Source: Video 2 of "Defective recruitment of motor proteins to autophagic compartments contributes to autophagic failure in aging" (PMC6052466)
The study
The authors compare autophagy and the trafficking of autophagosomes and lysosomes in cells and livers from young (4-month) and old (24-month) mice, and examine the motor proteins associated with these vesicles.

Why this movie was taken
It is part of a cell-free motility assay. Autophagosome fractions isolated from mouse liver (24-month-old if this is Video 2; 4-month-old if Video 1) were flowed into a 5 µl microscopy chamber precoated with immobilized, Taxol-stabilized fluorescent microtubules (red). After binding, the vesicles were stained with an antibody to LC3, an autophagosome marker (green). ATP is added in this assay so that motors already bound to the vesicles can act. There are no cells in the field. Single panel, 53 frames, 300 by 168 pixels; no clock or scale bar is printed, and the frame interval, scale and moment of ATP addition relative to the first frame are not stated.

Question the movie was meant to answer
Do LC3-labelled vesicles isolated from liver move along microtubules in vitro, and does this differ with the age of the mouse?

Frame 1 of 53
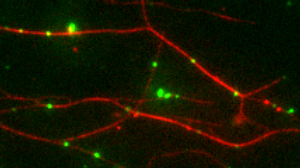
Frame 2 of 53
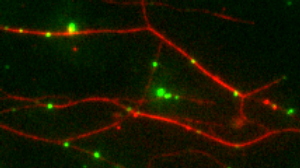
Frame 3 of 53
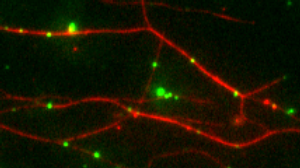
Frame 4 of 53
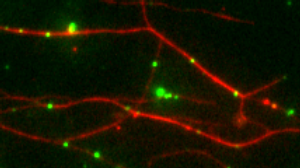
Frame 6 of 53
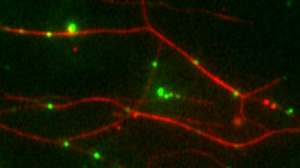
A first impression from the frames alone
A tubulin body takes one large jump, then creeps to its partner, passes an LC3 vesicle and stays. Seen: the largest displacement is between frames 1 and 2. Smaller same-direction shifts follow until contact near frames 13-14, and the pair stays together to the end. The body passes a faint LC3 vesicle that hardly moves. Inference: a fast start followed by a slow approach looks more like a relaxing tether or settling after a disturbance than constant-speed motor pulling. Surface-bound motors or one-dimensional diffusion with sticky capture remain possible. This is the most directional motion in the field, and it is not vesicle cargo.

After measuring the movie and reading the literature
Red particle glides to a neighbour and stops
In a cell-free preparation from mouse liver, one red particle makes a single jump along a thin microtubule, then glides at nearly constant speed past an LC3-labelled vesicle until it reaches a stationary red particle and stays; this one event looks more like ordinary motor transport than a slackening tether, but neither motor nor cargo was tested.

Cause first: nothing here tests whether ATP, a motor or a vesicle is responsible. There is no ATP-free or dye-only record, and the other movie's red channel is a single still image. What follows is one event, the only glide among six compact red bodies checked.

The motion itself is real. Red body B approaches a fixed red body A along a faint microtubule. Separation drops from 14.2 to 9.5 pixels between frames 1 and 2, falls to about 4.9 by frame 13, and stays there. Drift and repeated frames do not explain it, and planted tracks show the fitting is unbiased. B passes a faint LC3 spot, which shifts about one pixel as B overlaps it.

The first reader proposed a relaxing tether and named a test: decay for relaxation, constant slope for a motor. From frame 2 to 13 the slope is constant at 0.397 +/- 0.019 pixels per frame. Relaxation cut short by contact fits only by becoming a straight line, and decay times below about 20 frames are disfavoured. Against me, once frame 1 is included an exponential beats constant speed, although it misfits by up to 1.6 pixels. The data therefore show two phases, or a longer first interval, rather than one smooth relaxation. Unbiased diffusion as straight and steep as this is rare in simulation.

'Tubulin body' is not established. Livers were loaded with Texas red-ASOR, an endocytic ligand, and ATP was added after imaging began. B may be an endocytic vesicle, but microtubules are red as well. I favour a motor-carried vesicle stopped by another body, at about 55%. The slow glide, roughly 0.02 um/s and some tenfold below published processive runs, counts against it. A moved tubulin aggregate is the main alternative.

The paper scores LC3 vesicles only and does not mention the pair. In Fig. 4c the pair is together even at '0 sec', while the moving LC3 vesicle sits where it does in frames 1-4. The panel's red was probably taken at another time; it could instead precede the movie. No supplementary legend describes this assay.

Nearest papers opened describe isolated or reconstituted vesicles that run, pause and change phase on microtubules. What is left is one arrest beside a neighbour. The assay's founding paper could not be read. Interest is low.

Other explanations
1. Relaxing tether or settling (first reader): about 12%. For: the jump; frames 1-53 prefer an exponential to constant speed. Against: that curve misfits by up to 1.6 px; in frames 2-13 decay times below about 20 frames are disfavoured (2 delta logL 6.5 at 20; 21.6 at 5). The fair rival, decay cut short by contact, fits frames 2-53 only by becoming a straight line. A very slow relaxation (30 frames or more) stays possible, but not with the fast first step as its start.
2. Diffusion with sticky capture: about 8%. Unbiased diffusion is unlikely; biased diffusion is not excluded.
3. Tubulin aggregate moved by stray or shared motors: about 20%. Same kinetics, different identity; not separable here.
4. Frames 1 and 2 separated by a longer interval (for example, around ATP addition): independent of 1-3, and open. About 12 frame times at the later speed would be needed.
5. Drift, focus, duplicate-frame or fitting artefact: under 5%.

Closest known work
Nearest opened: PMC11130734 (passages): isolated phagosomes on microtubules in vitro have stationary, diffusive and processive periods; minus-end runs average 0.25 um/s. Same: isolated endocytic cargo with changing phases. Differs: bead phagosomes; no meeting of two cargoes in the passages read.
PMC10662051 (passages): vesicles with purified dynein and kinesin-3 show runs, pauses, reversals; single-motor medians 0.3-0.4 um/s. Differs: purified system.
PMC6052466 (source, opened): same field; LC3 only.
PMC5078996 (abstract opening only): self-propelled purified vesicles.
Murray & Wolkoff 2007, the assay's own reference, was not found in the library and is unchecked; it may already show this. Left as new: only the arrest of one red body at another, n = 1.

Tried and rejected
Relaxation with a hard stop, single exponential, and diffusion simulation. My earlier 23-unit AICc gap compared a line with a stop against an exponential without one and overstated the case; the fair comparison is in a check. Fit bias was rejected by planted tracks. Drift and repeated frames were rejected. Exact frame matching of Fig. 4c stayed approximate. Parts of two scripts failed and were replaced. Searches for the Wolkoff in vitro papers found none.

